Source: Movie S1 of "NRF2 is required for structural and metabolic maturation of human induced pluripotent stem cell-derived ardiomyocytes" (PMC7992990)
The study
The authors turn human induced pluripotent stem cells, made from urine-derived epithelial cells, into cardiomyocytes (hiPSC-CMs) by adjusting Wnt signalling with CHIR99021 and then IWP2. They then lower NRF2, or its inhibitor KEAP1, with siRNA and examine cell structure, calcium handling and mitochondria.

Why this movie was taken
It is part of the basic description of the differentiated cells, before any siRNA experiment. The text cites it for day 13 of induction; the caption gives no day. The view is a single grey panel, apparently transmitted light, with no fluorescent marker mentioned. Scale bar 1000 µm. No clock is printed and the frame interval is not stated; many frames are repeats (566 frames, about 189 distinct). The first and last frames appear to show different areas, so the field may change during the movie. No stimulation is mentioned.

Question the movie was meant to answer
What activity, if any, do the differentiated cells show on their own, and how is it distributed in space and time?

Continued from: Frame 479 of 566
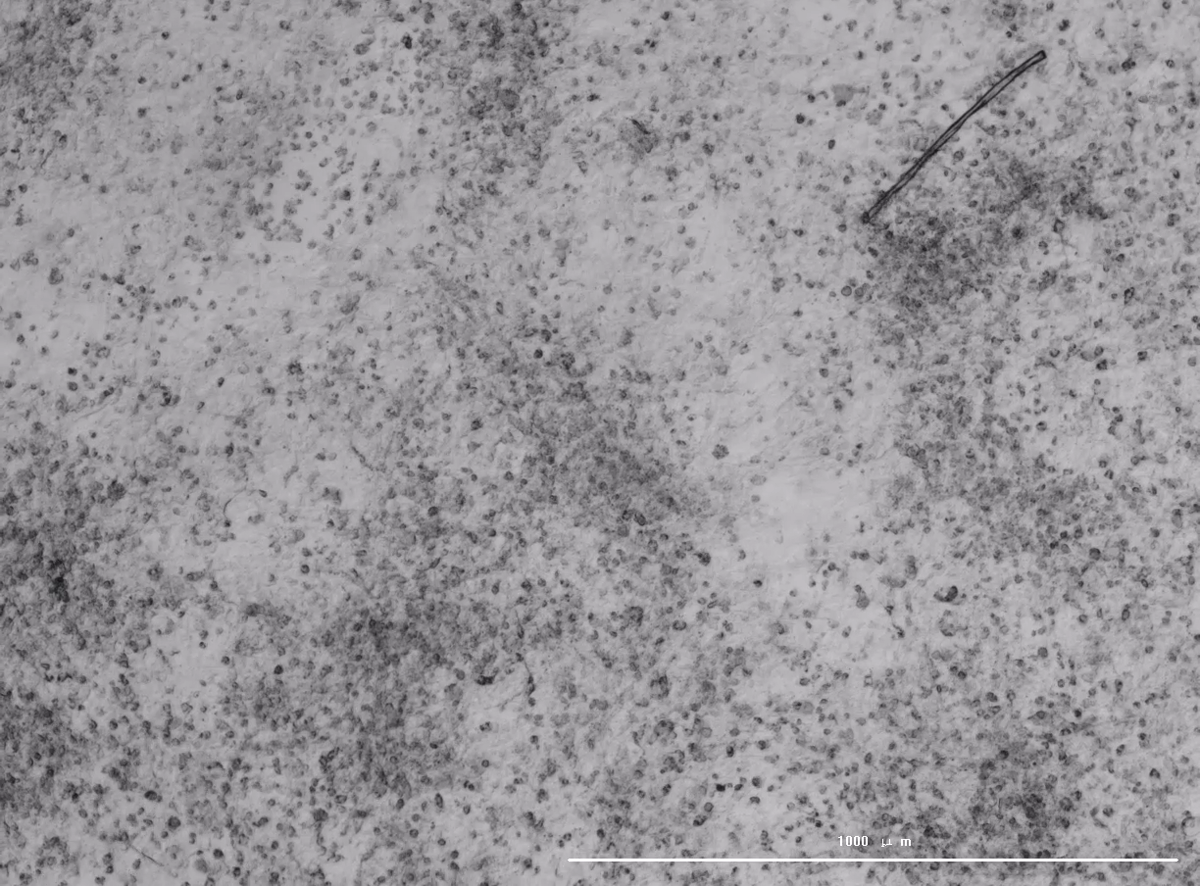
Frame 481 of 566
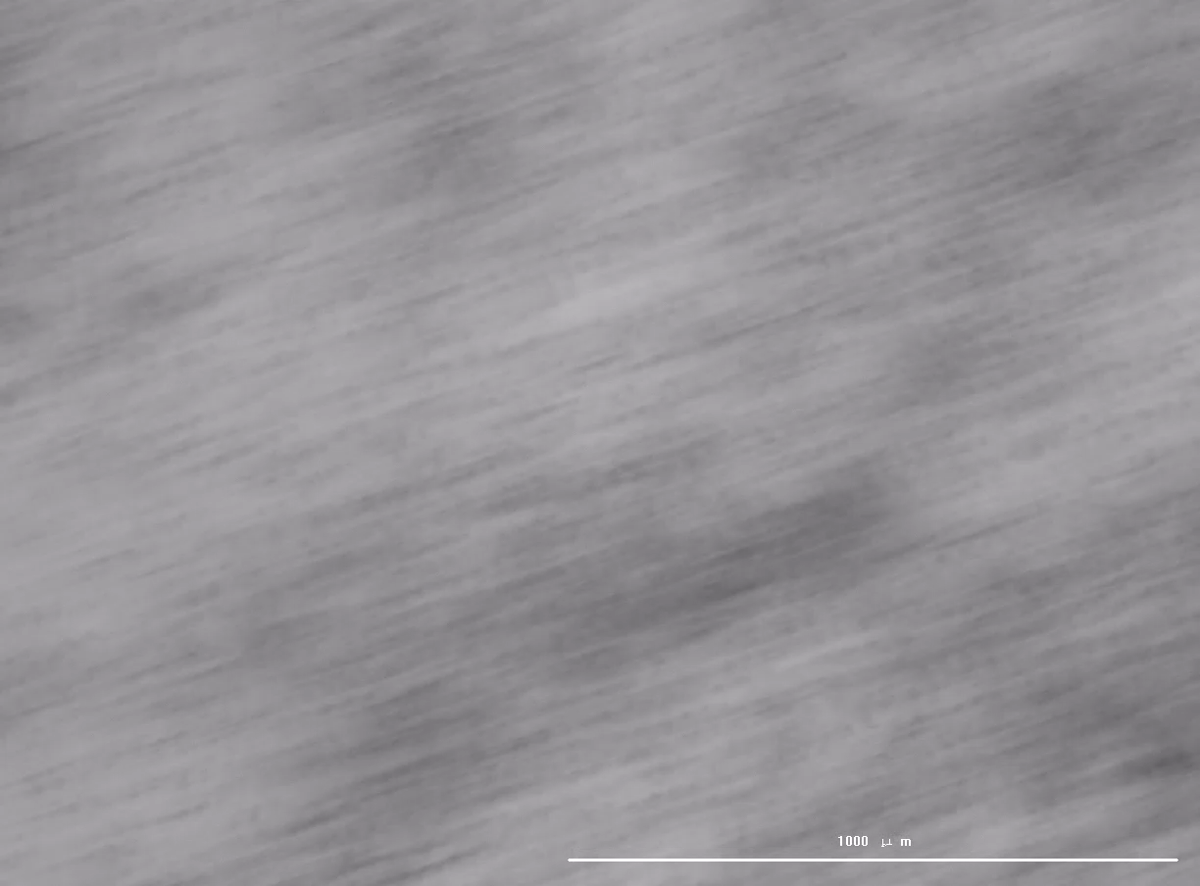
The culture shows no readable biological change here: the fourth area's cells hold position, then all lose their outlines at once, most likely because the dish is being moved again. Beats there displaced tissue by no more than about 20 µm and unevenly, whereas this smear draws dense and sparse cover alike into parallel streaks of many tens of micrometres, and even the stray fibre can no longer be made out. Neither contraction nor detachment would do that, and the streaks are no evidence of aligned muscle.

The fourth record therefore ends with the marginal tissue lengthened again between beats, while the fibre is once more towed toward the outer margin. The brief stillness beforehand is a repeated image, so it does not show that relaxation stalled. Whether the missed tow was a single failed wave, or a sign that tissue beyond that corner keeps its own rhythm, stays unresolved because the record stops here. The dark bands cannot be matched securely to the fourth area's patches, so they may already belong to other tissue.

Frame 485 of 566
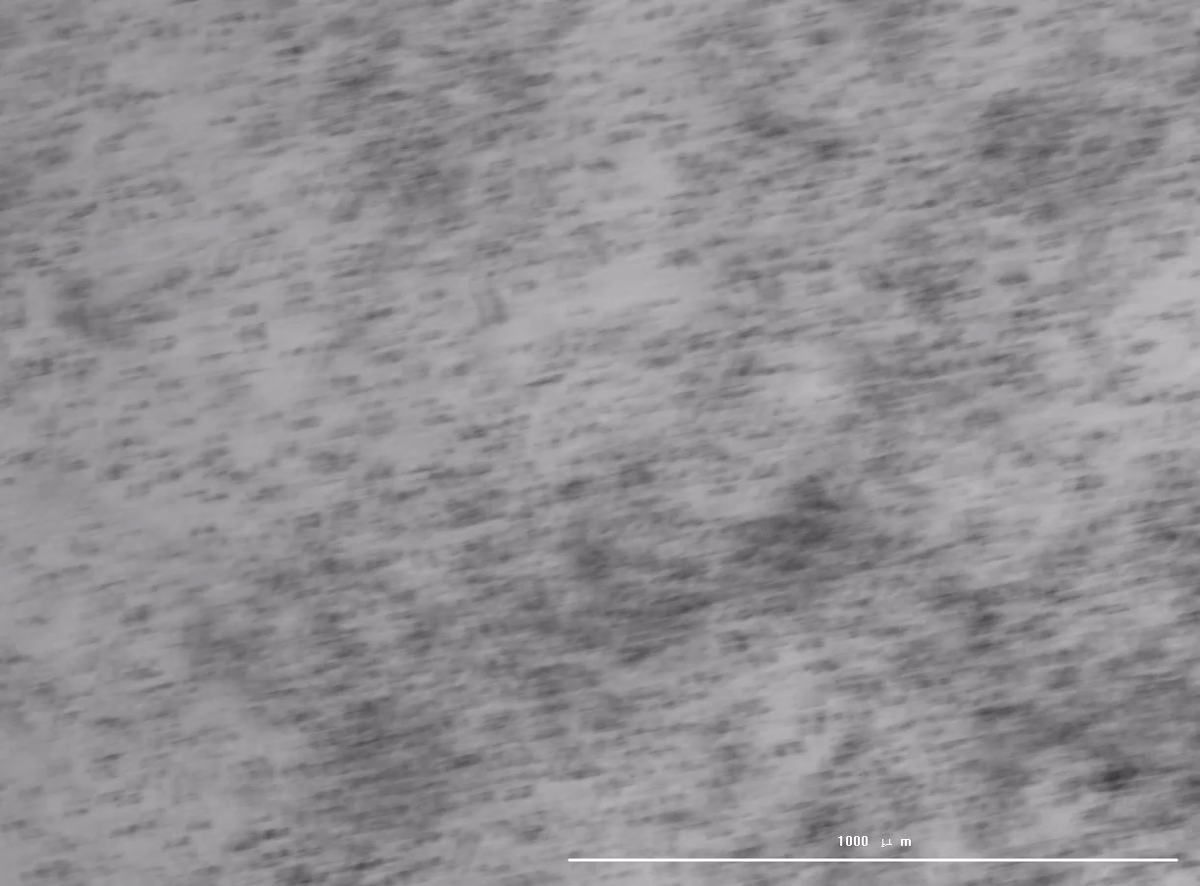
The culture now offers a fifth area, but its cells show no readable activity yet because the dish is probably still coming to rest. Its densest patch and the dark tissue near the lower margin lie roughly where the bands of the last smear were, so that smear probably already belonged here, and the 400 µm fibre is nowhere in view.

Most cells appear as short streaks a few tens of micrometres long, sharing one slant across dense and thin cover, and some look paired. The slant matches the travel, so neither elongated, aligned cardiomyocytes nor recently divided daughters should be inferred; the pairs are probably single cells recorded at two positions.

Dense tissue again forms diffuse patches, some joined into an irregular band several hundred micrometres long, beside thinner cover, which fits patchy growth and survival throughout the culture. The last two views are nearly identical, so they cannot show quiescence; beating must be judged once the cells are sharp.

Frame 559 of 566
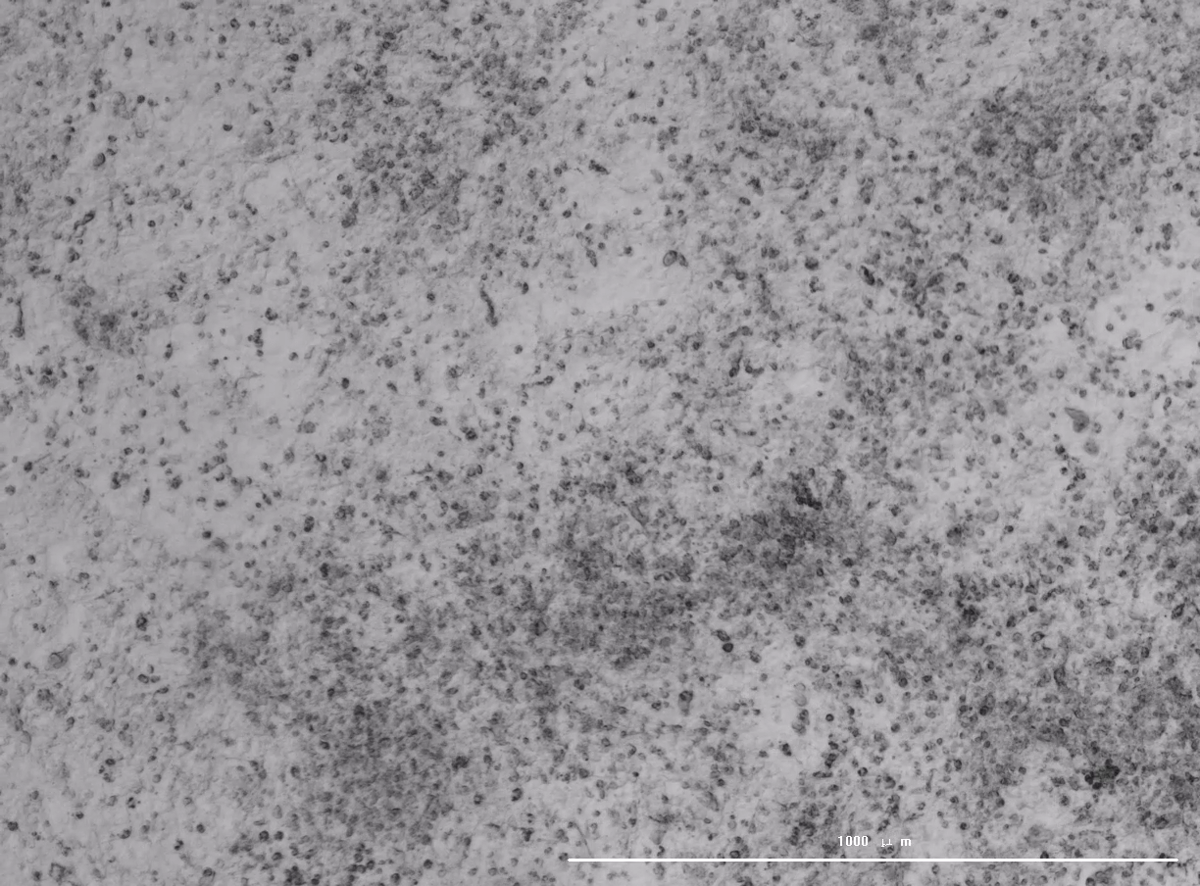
The fifth area beats on its own as well, so every area viewed while settled has now done so, all at an interval of about 17 frames. Four beats pass, moving most cells 8–22 µm and returning them among the same neighbours. Shortening starts around the marginal dense patch and the dark cluster below it, crosses the central dense tissue and ends in the thinner cover at the opposite upper corner about 6 frames later, in the same order at each beat.

The pull follows the wave. As the first patch shortens, central cells and the large fragment lying above it are drawn out and down toward it; as shortening moves on, they are released and pulled back. The thinner cover on the far side is not still: near that margin it moves about 20 µm and shortens by 2–3%, so it probably contains conducting muscle, or is at least tightly joined to it.

The streaks have resolved into mostly single round cells, supporting the motion-smear reading. Across the culture, spontaneous contraction looks widespread, regular and travelling; seconds per beat and pacemaker sites remain unknown.

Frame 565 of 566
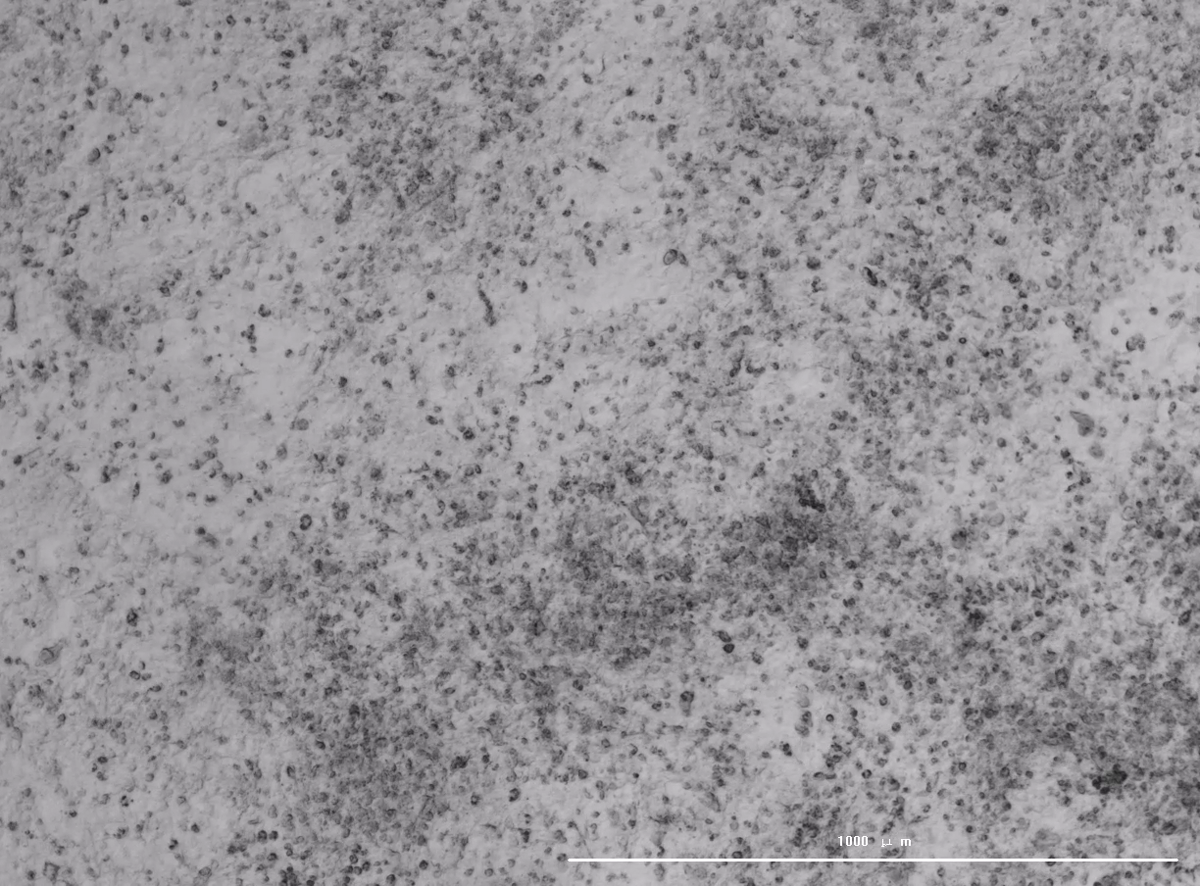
The fifth area is caught between two waves. Cells of the marginal dense patch, the dark cluster below it and the large fragment above begin the next beat, moving about 10–15 µm toward the near margin, and are still displaced as the record ends, so the recoil is unseen. Over the same few frames cells in the thinner cover at the opposite margin move about 15 µm outward the other way, while the central dense tissue shifts only about 5 µm.

This opposite pull fits the travelling contraction seen here already. The previous wave is just reaching the far corner, where tissue is at its shortest, and is probably pulling from beyond that margin, while tissue near the starting margin begins to shorten again; the middle has relaxed and is held between them. Separate pacemakers at each flank are not needed, though they cannot be excluded. The stillness at first is a repeated image.

Overall, the culture contracts spontaneously, regularly and as waves that cross each area in a fixed direction. The interval is known only in frames, and the sources of the waves lie unidentified.

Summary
The differentiated culture is an uneven sheet of dense patches and thinner cover that contracts spontaneously and rhythmically. In other hiPSC-CM cultures, spontaneous depolarisation triggers calcium release, crossbridges shorten the cells, and calcium removal lets them relax; here only the mechanical result is visible. No clock or frame interval is given, so times are frame numbers. Five areas were viewed, one of them twice: first 1–134, second 139–258 and again 338–405, third 262–337, fourth 409–480, fifth 484–566. In every area, tissue moved by roughly 5–20 µm and returned among the same neighbours at nearly the same interval, 16.6–17.0 frames on average. Three to eight beats were recorded per visit. Within each area, shortening crossed the field (about 2 mm wide) in a fixed direction, taking about 5–7 frames, and the second area showed the same direction on both visits. Local shortening was about 1–5% in area, in thin cover as well as dense. Whole-field smears between areas reflect dish movement, not physiology.

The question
Largely answered. Cells contract without mentioned stimulation in all five areas. In time, the activity is regular: the beat interval is steady in each visit, nearly identical between areas, and about seven intervals separate the last beat of the second area's first visit (243) from the first full beat of its second (361), so the rhythm was probably not reset if recording was continuous. In space, it is a travelling contraction and not simultaneous: clearest at 145–255 and 344–403, and seen also at 1–133, 265–335, 415–479 and 490–565. This most simply means excitation conducted through coupled cells. What remains open is the rate in seconds, where the waves start, whether the areas share one source, and which cells are cardiomyocytes. Areas viewed in turn cannot be tested for synchrony, and contraction timing only approximates electrical timing: in another hiPSC-CM sheet the two spread differently (PMC7511828).

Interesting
1. Each wave advances only about 3–5 mm per beat interval, a figure that needs no clock. In hiPSC-CM tissue rings, published speeds and rates imply about 8 mm per beat for re-entrant waves and far more for ordinary spontaneous beats (PMC7070090). Slow conduction in immature tissue, or a circulating wave, could explain it. The short distance is moderately certain, its cause is not. Wide-field voltage imaging of the whole well would show a focal source or a rotating one; a gap-junction blocker would test coupling.

2. In the fourth area, the tow on the stray fibre's outer end appeared at about 414, 431 and 449, was missing near 465 although the opposite side of the field contracted as usual, and returned by 478. A wave may have failed in tissue beyond that corner, or that tissue may keep its own rhythm. The missing tow is clear, but it happened once. A longer recording centred there, with calcium imaging, would separate these.

3. At 559–565 in the fifth area, opposite flanks moved outward while the centre shifted little. One wave leaving as the next begins explains this, without separate pacemakers. Confidence is moderate. Calcium imaging with blebbistatin, which stops contraction, would show whether the electrical wave follows the same path.

